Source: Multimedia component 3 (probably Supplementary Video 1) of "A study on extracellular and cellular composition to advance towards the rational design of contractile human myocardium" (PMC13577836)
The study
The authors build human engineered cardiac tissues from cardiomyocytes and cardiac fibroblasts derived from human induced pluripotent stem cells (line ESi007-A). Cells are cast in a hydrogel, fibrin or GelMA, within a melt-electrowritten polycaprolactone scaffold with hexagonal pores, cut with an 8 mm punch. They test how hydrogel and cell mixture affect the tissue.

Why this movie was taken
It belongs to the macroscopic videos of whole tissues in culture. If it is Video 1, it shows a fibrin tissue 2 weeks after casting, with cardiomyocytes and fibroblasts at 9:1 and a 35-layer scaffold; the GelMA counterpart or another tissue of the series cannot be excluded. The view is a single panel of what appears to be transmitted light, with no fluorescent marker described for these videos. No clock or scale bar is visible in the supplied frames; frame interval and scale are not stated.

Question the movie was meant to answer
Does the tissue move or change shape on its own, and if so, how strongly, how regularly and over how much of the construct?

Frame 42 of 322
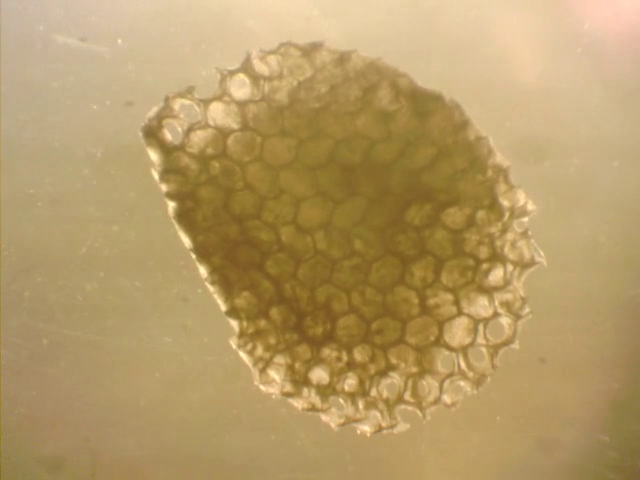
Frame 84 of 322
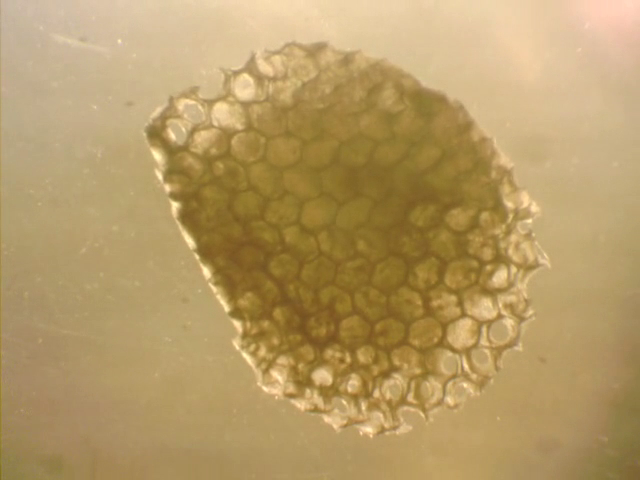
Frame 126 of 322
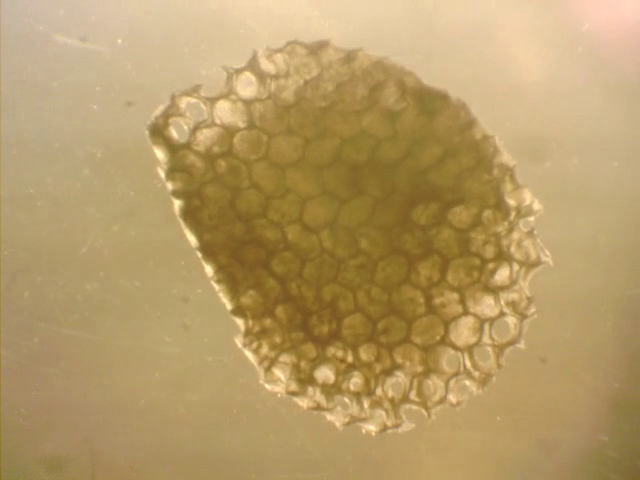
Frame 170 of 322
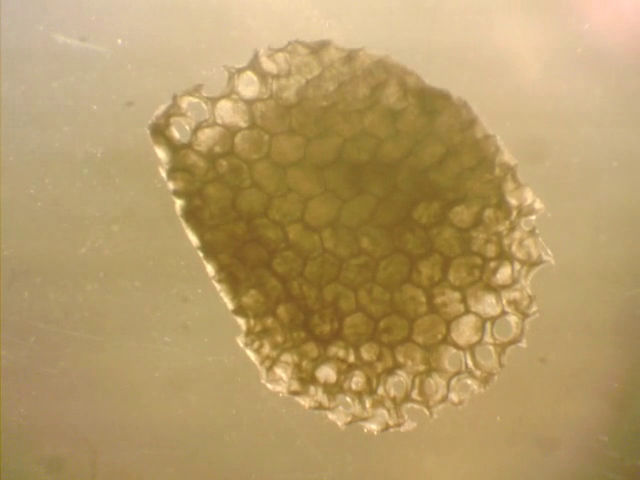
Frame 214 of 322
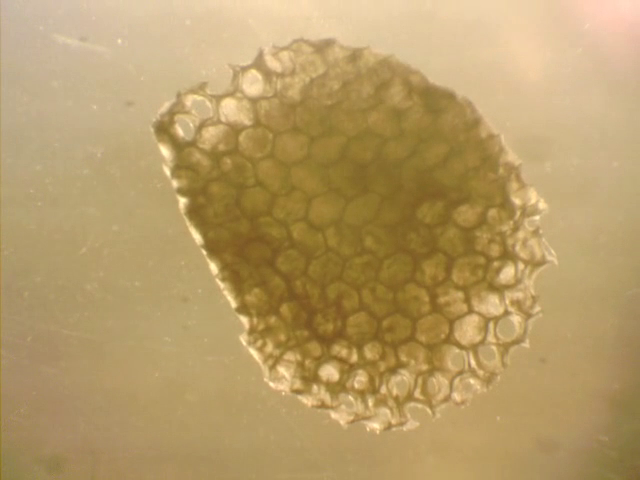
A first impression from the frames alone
Grouped beating has the timing signature of Wenckebach-type exit block, roughly three beats per four hidden pacemaker cycles. The noted onsets (32, 64, 90, 112, 148, 174, 196, 230, 254, 277, 311) give intervals of 32, 26, 22, then 36, 26, 22, then 34, 24, about 23, then 34. Three features go beyond 'irregular'. The interval shortens, or at least does not lengthen, through each group before the pause. Every pause is shorter than twice the interval before it. The groups have nearly constant total length (80, 84 and about 81 frames), although single intervals vary by more than half. In clinical electrophysiology this is the classic pattern when a regular pacemaker drives muscle through a link whose delay grows beat by beat until one impulse fails. Inference: one regular hidden source of about 20 to 21 frames, with every fourth impulse blocked, would fit. That would put the fault at a weak source-to-muscle junction, perhaps fibroblast-rich or thinly filled, instead of requiring two rival pacemakers. The limits are only three groups, a last group that hardly shortens, and about two frames of timing error. Two coupled oscillators or triggered activity could produce a similar order.

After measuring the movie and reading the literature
Heart tissue beats in repeating groups of three
In one of eight clips, a lab-grown piece of human heart tissue beat in a repeating long-medium-short rhythm, but the strict blocked-pacemaker reading predicts an earlier beat that is not there, and the cause remains untested.

The strict exit-block reading fails the one prediction this movie can test. If three beats always follow four hidden impulses, the fitted pattern needs a beat near frame 11; movement there is 1-3% of a beat. Instead, frame 1 shows the tail of an unlisted beat, with 34% of a contraction left and the beat's own spatial pattern. The clip therefore opens with two long intervals, about 37 and 34 frames.

The rhythm itself is real. All 11 listed contractions are present, each shrinking the construct by 1.4-1.8% in area after drift is removed. Intervals run 33.7, 25.0, 22.5, then 36.3, 25.2, 22.5, then 34.6, 22.9, 22.4, then 35.2 frames. Each nearly equals the one three beats earlier. Shuffled intervals rarely match this (p about 0.001), but p weakens to 0.02-0.04 with the early beat, and the pattern was chosen after viewing. Repeated images limit timing, but the grouping survives when distinct images are counted. Shortening inside groups, 2.5, 2.7 and 0.5 frames, is close to timing error.

The cause is untested. Group lengths would fit a hidden source of 20-21 frames, but a free clock fit is not clearly better than for shuffled intervals. Timing errors accumulate more than a steady clock with independent jitter predicts, and fall within the range for a pacemaker that resets itself. With 11 beats this is modest evidence, and a drifting clock would look similar. No local twitch was seen in four of four pauses, though a small source would be invisible. I favour unsteady pacemaking at about 65% and put exit block at about 15%.

It is one tissue in one clip. None of the three opened movies long enough to test repeats it, nor does a fourth already decoded. One of these, mmc7, is by file order the tissue without added fibroblasts, but one negative clip says nothing about whether fibroblasts matter.

The source passages give mean rates, coordinated fibrin beating, slower conduction with fibroblasts and simulated re-entry, not interval structure. Its figures could not be viewed, and the supplement has nothing on rhythm. Nearest in print, rat cardiomyocyte monolayers show pauses between bursts of faster beats, and grouped beating has been known since 1873. What is left as new is a near-repeating three-beat cycle in one human scaffold tissue. Minutes of timestamped voltage or calcium mapping would decide the cause.

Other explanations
1. Wenckebach-type 4:3 exit block (about 15%, lowered after). FOR: group sums divided by 4 are 20.3, 21.0 and 20.0 frames, below every observed interval as required; interval order and short pauses match the clinical definition. AGAINST: no beat at the predicted frame 11, and two long intervals in a row at the start. Residuals drift more than a fixed clock should allow. A free clock fit is not clearly better than for shuffled intervals (delay range/period 0.40; shuffled 5th percentile 0.40), and with the early beat the best clock jumps to 16.4 frames with range/period about 0.60. The third group does not shorten measurably. No local twitch was seen in 4 of 4 pauses (global residual 0.5-1.2% of a beat; largest patch residual 0.40 px); weak evidence, since a small source would be missed. A change of block ratio at the start could rescue the idea, at the cost of extra free choices.
2. Alternating start sites or triggered beats (about 15%). Early-frame patterns could be compared for 8 of 11 beats (correlation 0.16-0.90) and do not sort by place in the group; those images were caught at different contraction phases, and the frame rate cannot resolve spread.
3. Frame-timing artefact (about 5%). Frame holds are real, but grouping persists in distinct-image counts, and contraction width SD is 1 frame.
4. Drift or handling: rejected as the source of the beats, because strain is measured after translation is removed.

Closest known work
Nearest in system: PMC4452796 (opened, matching passages). Same: spontaneous cultured cardiomyocytes filmed by video, interbeat variability measured, 'occasional pauses between bursts of faster beats', more than one activation site mapped. Differs: rat monolayer on PDMS, and no fixed three-beat cycle in the passages read.
Nearest in proposed mechanism: PMC12905712 (opened). Same: grouped beats, shortening intervals, short pause. Differs: a patient's ECG with a known node.
PMC11604727 (opened): group beating shown in isolated frog heart in 1873.
PMC8920264 (opened, matching passages): pacemaker region relocates between beats in stem-cell cardiomyocyte monolayers.
PMC3197640 (opened, matching passages): drug-induced irregular beating (RR scatter) in fibrin human engineered heart tissue.
PMC5877903 (opened): no matching passage.
PMC4935945 (not opened, abstract only): theoretical 'dynamical Wenckebach block'.
LEFT AS NEW: only the near-repeating three-beat cycle in one undrugged human scaffold tissue.

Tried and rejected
Raw patch displacement was contaminated by drift and one patch lost lock, so affine strain was used. Script failures in checks were rerun. Frame 58 is a shift without area change, not a beat. Search for local twitches in the pauses: none. Grouping beats by onset pattern: unresolved. Free hidden-clock fit: not discriminating. Strict 4:3 fit extrapolated backwards: predicted beat absent. My first version gave exit block 25% and leaned on a hand-set toy; both are corrected. Tests that cannot be run here: voltage or calcium mapping, gap-junction drugs, a longer recording. Frame rate is unknown, so no intervals are given in seconds.

